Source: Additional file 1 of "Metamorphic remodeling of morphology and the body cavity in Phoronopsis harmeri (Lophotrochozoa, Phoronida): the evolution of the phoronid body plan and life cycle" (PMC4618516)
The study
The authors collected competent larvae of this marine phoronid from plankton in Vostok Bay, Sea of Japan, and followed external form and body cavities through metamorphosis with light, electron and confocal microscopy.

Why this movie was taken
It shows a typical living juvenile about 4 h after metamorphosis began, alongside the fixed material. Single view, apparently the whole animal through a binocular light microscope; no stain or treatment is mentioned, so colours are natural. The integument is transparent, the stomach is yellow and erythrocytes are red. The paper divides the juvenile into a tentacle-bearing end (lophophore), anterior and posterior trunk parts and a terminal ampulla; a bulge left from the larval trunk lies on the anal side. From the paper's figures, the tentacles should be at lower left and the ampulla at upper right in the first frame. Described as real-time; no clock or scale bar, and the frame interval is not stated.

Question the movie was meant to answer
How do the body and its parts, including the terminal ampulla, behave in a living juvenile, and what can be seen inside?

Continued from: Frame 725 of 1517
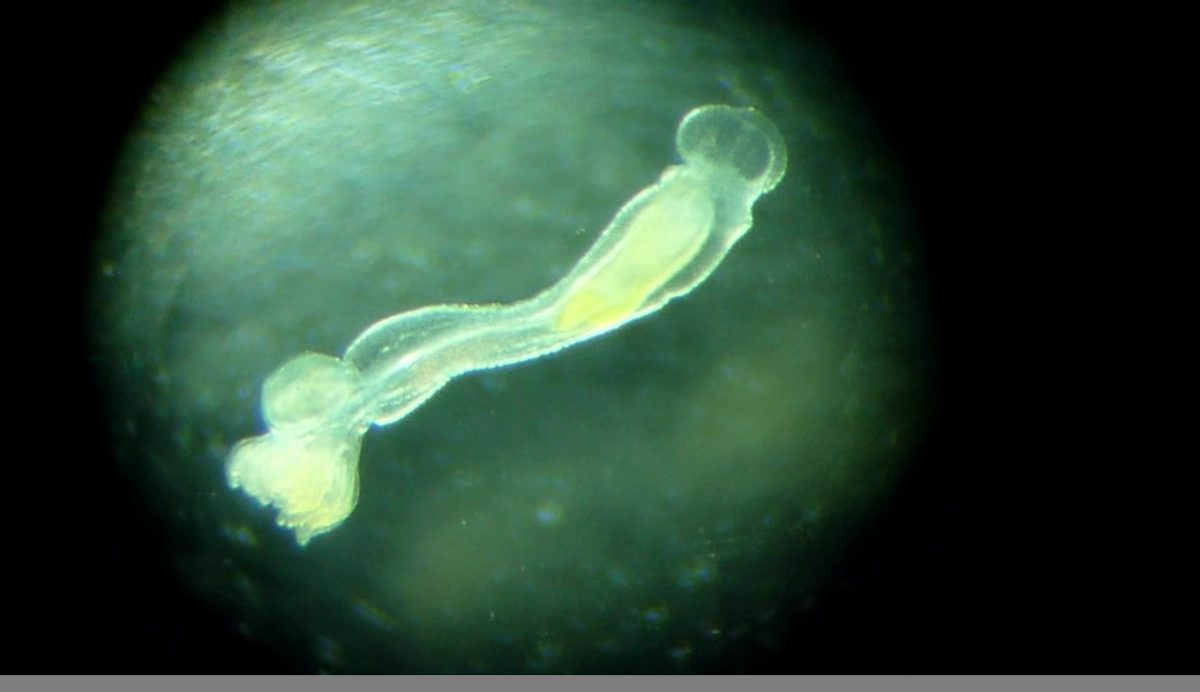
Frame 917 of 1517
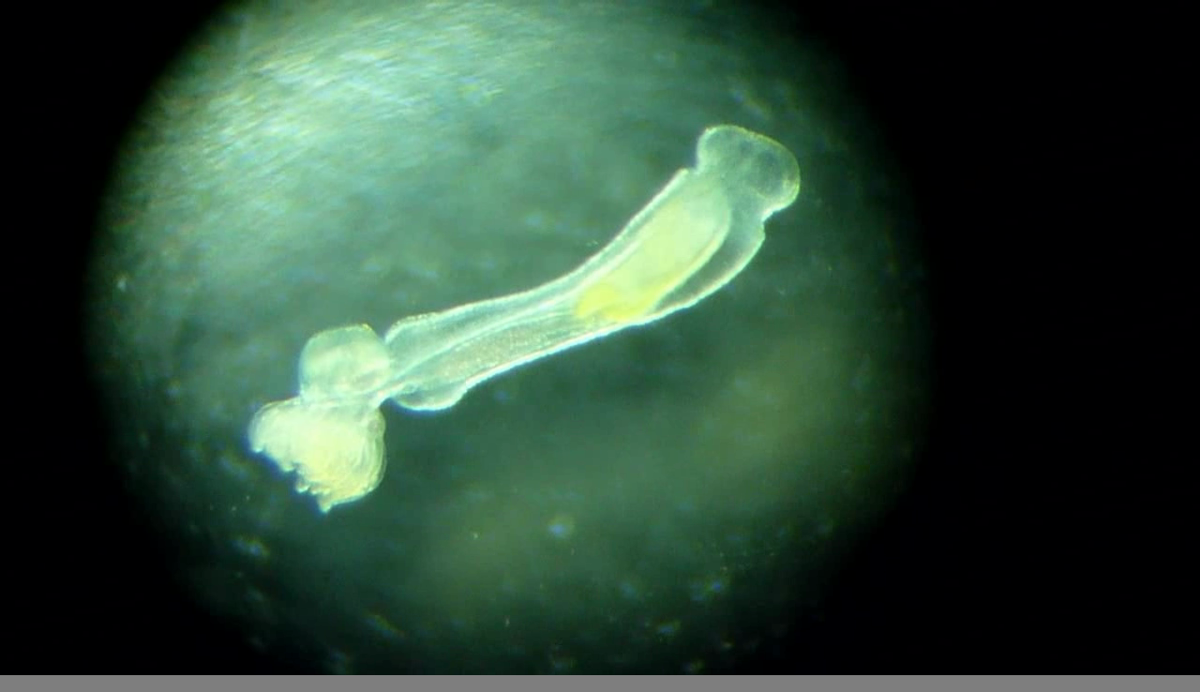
The juvenile straightens its front half and shortens it slightly after a pause in the swing. Against specks in the water, the lophophore and larval-trunk lobe stay still for over a third of the interval, then swing together toward the anal side and nearly stop, while the stomach and ampulla shift about half as far. The anal-side arch flattens into an almost straight wall, so longitudinal muscles on that side are probably contracting again.

The pocket opposite, recently flattened, rounds up into a distinct bulb. Its return suggests a yielding wall region that fills and empties as coelomic fluid is displaced, although slack gathered into a fold could contribute.

The ampulla crumples while the lophophore is still at rest. A crease divides its tip and deepens until overlapping lobes form, and these last for much of the interval before merging late into a broader, skewed cap still held behind a neck. The adjacent wall folds smooth into a clear fluid space beside the stomach. Uneven muscle contraction around the ampulla probably redistributes fluid locally and, starting before the swing, is not simply a consequence of it, although body roll could mimic part of this. A diffuse reddish tinge persists among the straightened gut strands; blood flow remains unresolved.

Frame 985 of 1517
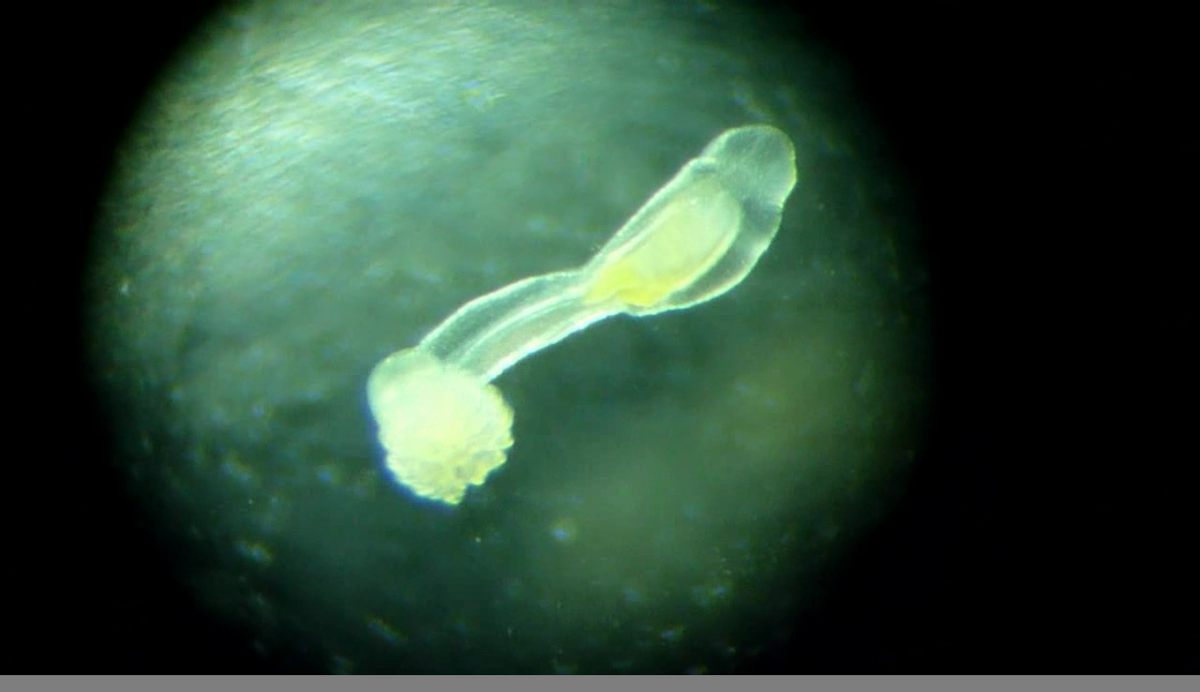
The juvenile reverses its steering and retracts its front end, drawing the lophophore toward the stomach slowly at first, then more quickly. The stomach's front barely moves and the anal-side wall arches again. Longitudinal muscles are probably contracting in the anterior trunk, more strongly opposite the anus. The true retraction is modest. The larval-trunk lobe comes only about a tenth to a seventh closer to the stomach, while the tentacle crown turns on it, covers much of the lobe and hides the front of the trunk, so the visible trunk loses nearly a third of its length. Much of the apparent shortening is therefore the crown folding back over the trunk.

The bulb opposite the anal side shrinks away while the crown is still turning, strengthening the idea of a yielding, fluid-filled fold. The anterior trunk does not widen as it shortens. Instead, a waist tightens just ahead of the stomach, while the clear space around the stomach widens and the ampulla's neck relaxes into a smoother outline. Coelomic fluid probably moves rearward, with the ampulla merging into the swollen posterior trunk, though body roll could contribute. Blood flow remains unresolved.

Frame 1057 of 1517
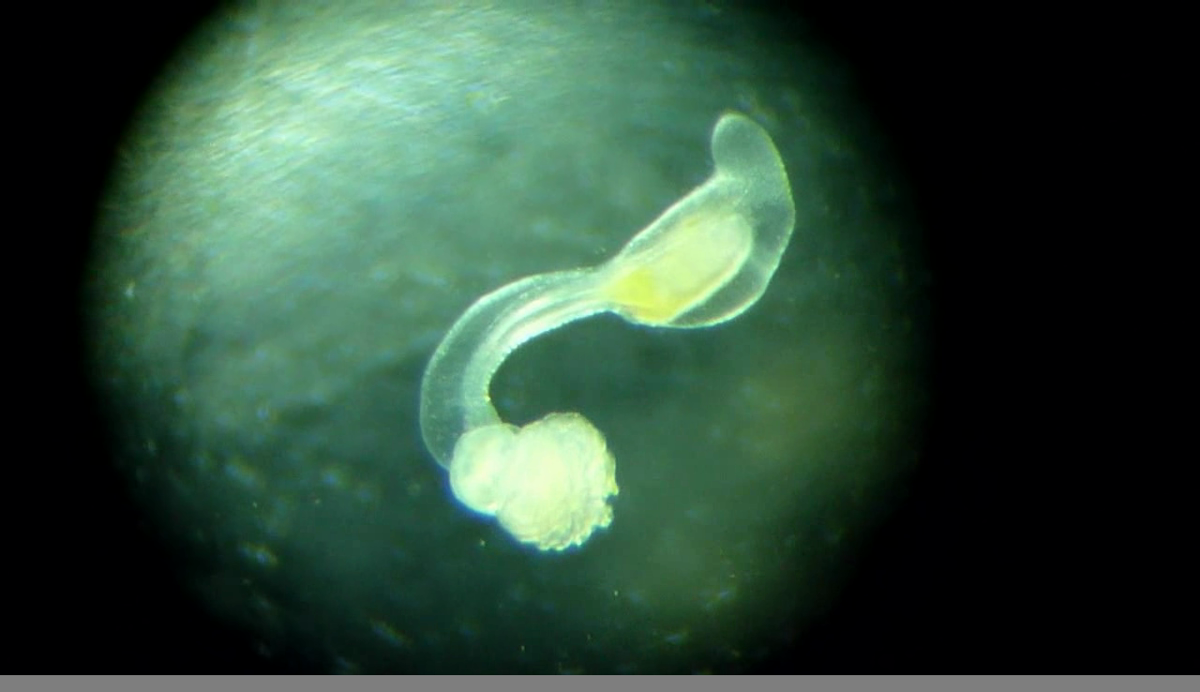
The juvenile now bends and then re-extends without straightening, while its ampulla bends the opposite way, giving the body an S shape. The lophophore first curls quickly away from the anal side, then moves out from the stomach at a slower, steady pace. Longitudinal muscles opposite the anus probably stay contracted: the gut strands hug that finely crenated wall, and clear coelom fills the anal-side arch. The added length, about a third or more along the curve, probably comes from circular muscles squeezing the trunk, because the waist ahead of the stomach becomes longer and slimmer. Some is only trunk uncovered as the crown turns, which supports the earlier suspicion that foreshortening exaggerated the retraction.

As extension begins, the ampulla narrows from a broad cap into a knob hooked toward the anal side, with a notch at its base. One-sided contraction there could supply some fluid forward, though the stomach slides slightly rearward and body roll may contribute. The ampulla is clearly a mobile, reshaping end rather than a passive balloon.

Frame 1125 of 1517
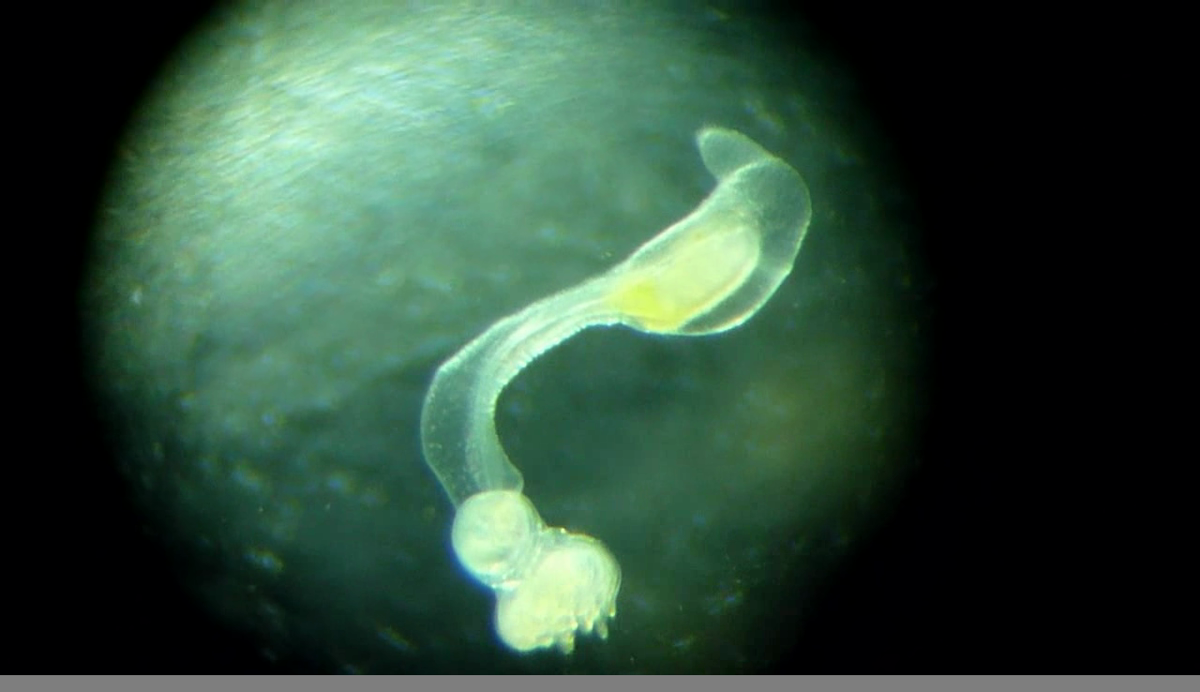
The juvenile keeps re-extending its front end and now opens the bend, while its ampulla hooks further. The lophophore moves steadily away from the stomach, whose front hardly shifts, and the trunk between them lengthens modestly. Circular muscles are probably still squeezing the long waist while longitudinal muscles opposite the anus yield. That inner wall remains finely crenated, so slack persists, and a small corner flares beside the lophophore, perhaps where displaced coelomic fluid collects. The anal-side arch turns angular as it straightens.

The tentacle crown tilts away from the larval-trunk lobe, exposing a narrow junction and short, separate tentacle tips. These two parts therefore flex on each other, although turning probably accounts for their changed apparent sizes.

The ampulla's knob narrows and folds over toward the anal side across a deepening crease, while the wall behind it stays rounded. One-sided contraction could displace fluid from the tip into that neighbouring space, though body roll may exaggerate the fold. Blood flow remains unresolved.

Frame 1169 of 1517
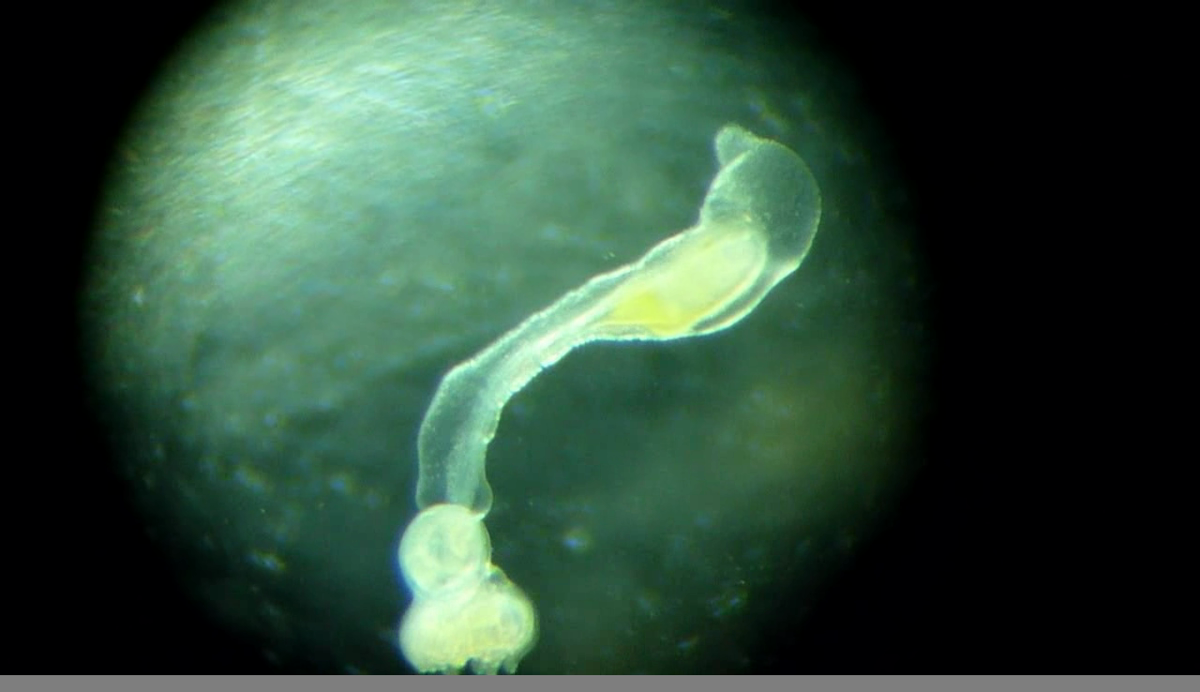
The juvenile continues to unbend its front end with little further extension, while squeezing the posterior trunk and refilling its ampulla. The lophophore and larval-trunk lobe swing steadily toward the anal side and come nearly into line with the anterior trunk, but the path from stomach to lobe does not clearly lengthen. Anal-side longitudinal muscles are probably shortening: the wall on that side turns wavy along the waist and the gut strands straighten. The corner opposite rounds into a bulb again, as expected of a yielding, fluid-filled fold.

Behind the waist, the wall closes in on the stomach, which becomes longer and slimmer as its front advances while its rear hardly moves. The clear space beside it narrows, a neck forms behind it, and the ampulla swells into a broad dome as its hooked tip shrinks to a nub. Circular muscles around the stomach are probably driving coelomic fluid rearward, with the tip's fluid joining the dome, although body roll could contribute. Blood flow remains unresolved.

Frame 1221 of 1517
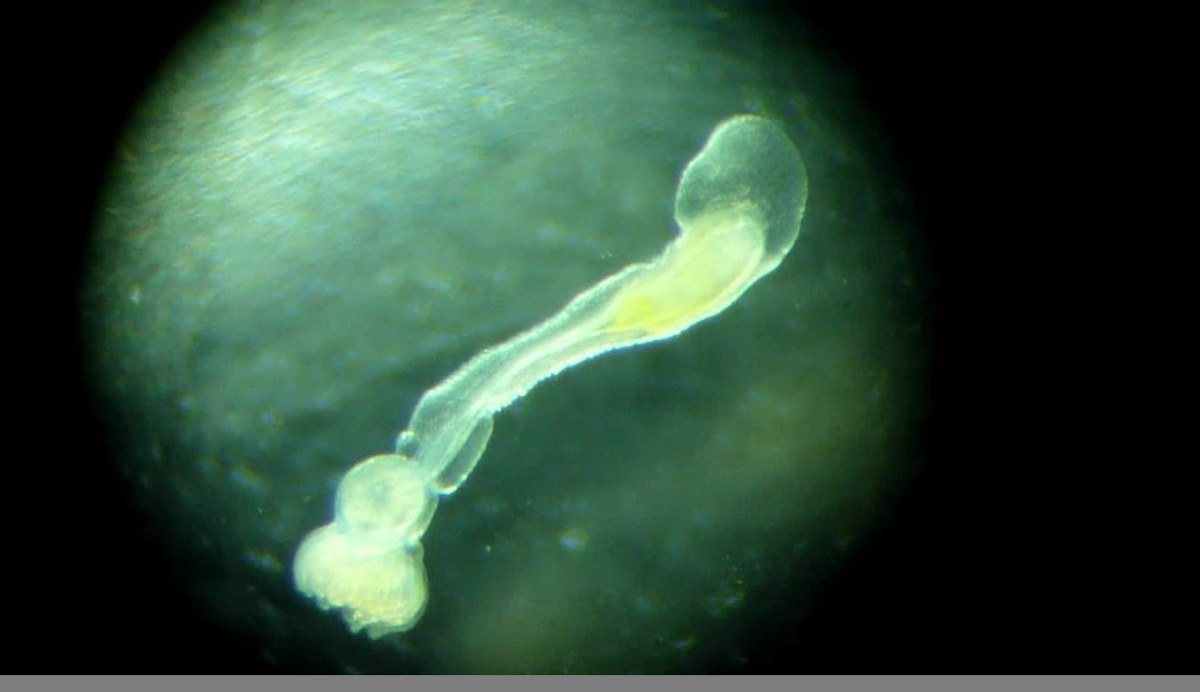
The juvenile straightens its anterior trunk further by steering, and its front end refolds much as in the earlier swing. The larval-trunk lobe moves steadily toward the anal side while the stomach's front stays nearly still, and the trunk between them shortens slightly. The tentacle crown tilts the same way on the lobe, fastest at the end, so it flexes on its own as well.

Anal-side longitudinal muscles are probably contracting: the small knob beside the lobe reappears and pinches into a round bead. The bulb opposite stretches into a long, clear pouch, sharply bounded from the crenated wall behind it. These repeats suggest preset weak points or folds in the wall, though body roll may help reveal the pouch.

Posteriorly, the clear space beside the stomach nearly closes as the ampulla's nub merges into a fuller, slightly wider dome. This supports circular muscles driving coelomic fluid rearward, again with roll as an alternative. Blood flow remains unresolved.

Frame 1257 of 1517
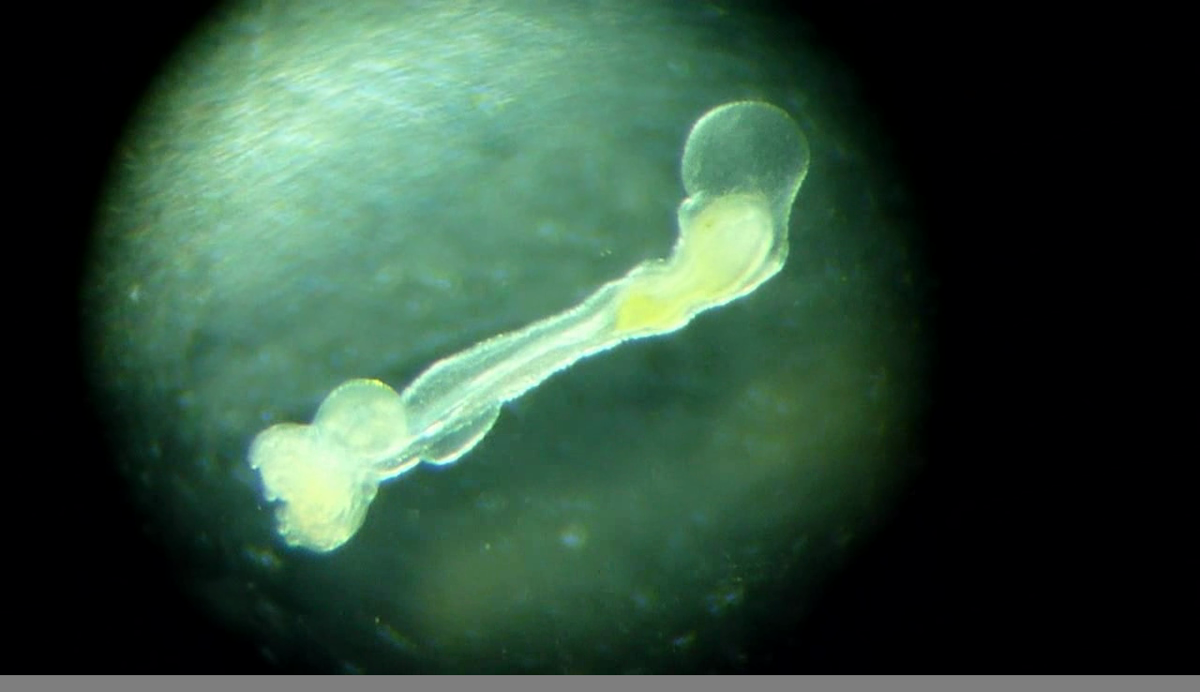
The juvenile keeps steering its front end toward the anal side, now straightening the anterior trunk almost completely. The larval-trunk lobe and tentacle crown swing steadily and turn by about the same amount, so the separate crown flexion seen earlier has largely stopped. The distance from stomach to lobe stays nearly constant, which fits anal-side longitudinal muscles shortening while the opposite side yields.

The lobe presses against the anal-side wall and the small bead there disappears from view, either absorbed into the tightening fold or covered. On the opposite side the long pouch is drawn into a shallower crescent, and a narrow strip of wall comes into view between it and the lophophore. This favours the pouch being slack wall that unfolds as that side lengthens, though its fluid may also be shifting.

The ampulla becomes a rounder, more symmetrical dome of similar width above a newly notched neck, while the posterior trunk kinks around the stomach. Local circular contraction is probably defining the neck, but without clear net inflation; slight roll could contribute. Blood flow remains unresolved.

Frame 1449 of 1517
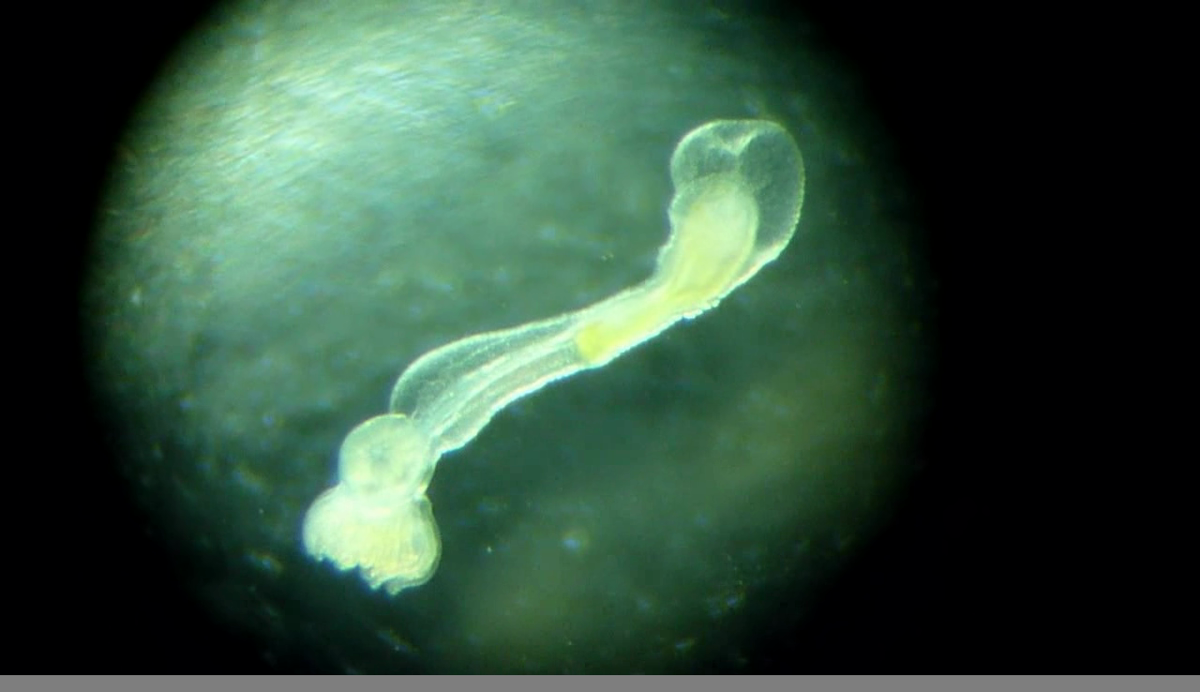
The juvenile briefly completes its swing toward the anal side, stops, then reverses its steering and bends its front end away from the anal side again, while its ampulla puckers inward. After the turn, the larval-trunk lobe and tentacle crown swing gradually, nearly pause, then move faster late in the interval. Longitudinal muscles opposite the anus are probably shortening, and the clear coelom swells into an anal-side shoulder. The pouch opposite merges into the wall and dwindles although its side is now shortening, which weakens my slack-wall reading and favours fluid moving out of it.

The trunk between stomach and lobe shortens by about a seventh, largely because the stomach's front advances. The stomach lengthens and slims as its surrounding kinks smooth out, which fits circular muscles squeezing it.

The ampulla first flattens, then an infolding deepens at its tip and divides it into two lobes as the stomach's rear enters it. Clear space opens along the stomach opposite the anus. Local muscle contraction in the ampulla wall is probably displacing fluid there, though roll could contribute.

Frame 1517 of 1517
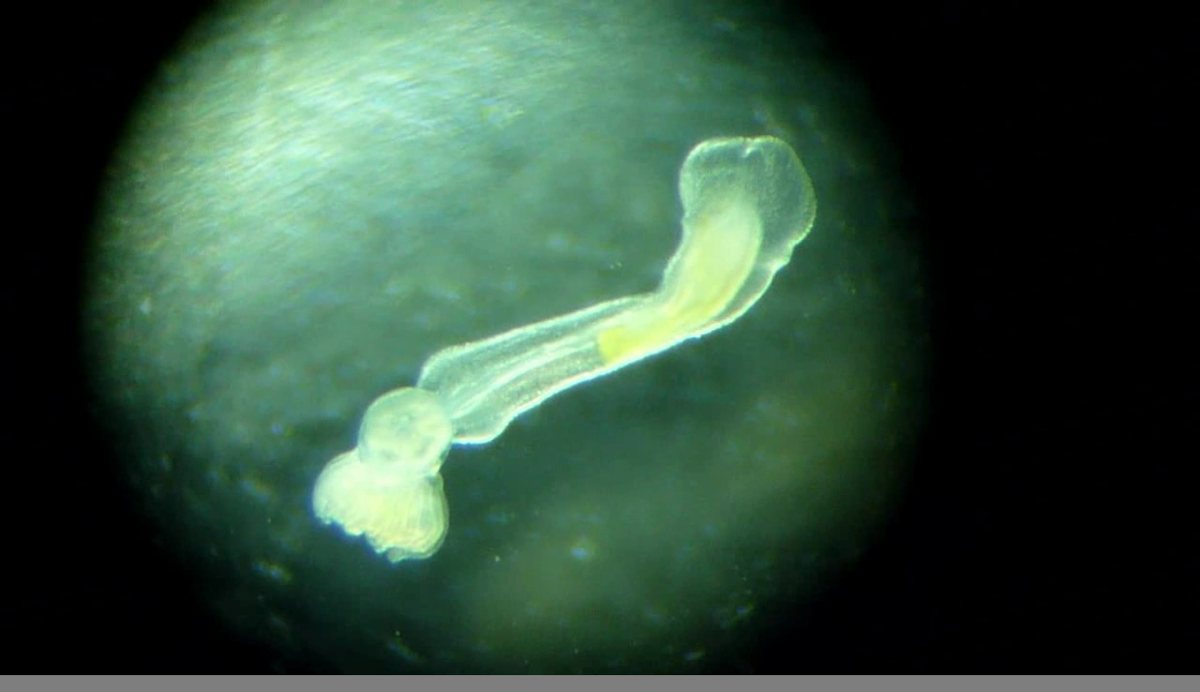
The juvenile ends the film by reversing once more, gradually swinging its lophophore and larval-trunk lobe back toward the anal side and drawing them slightly toward the ampulla. The distance from stomach to lobe hardly changes because the stomach's front also slides backward, so anal-side longitudinal muscles are probably steering the front end while the gut shifts with little resistance.

The anal-side shoulder flattens as the pouch opposite refills and the gut strands move toward the middle of the trunk. This supports coelomic fluid shifting from one side to the other, although slack wall probably helps form the pouch.

In the ampulla, the infolding shrinks to a small notch and the two lobes merge into a flat-topped cap of similar width. The wall opposite the anus gains folds near the base, and the stomach beside it looks slimmer. Relaxation at the tip with contraction near the base could explain this, though roll may contribute. The ampulla thus remains actively deformable, while blood flow was never resolved in these views.

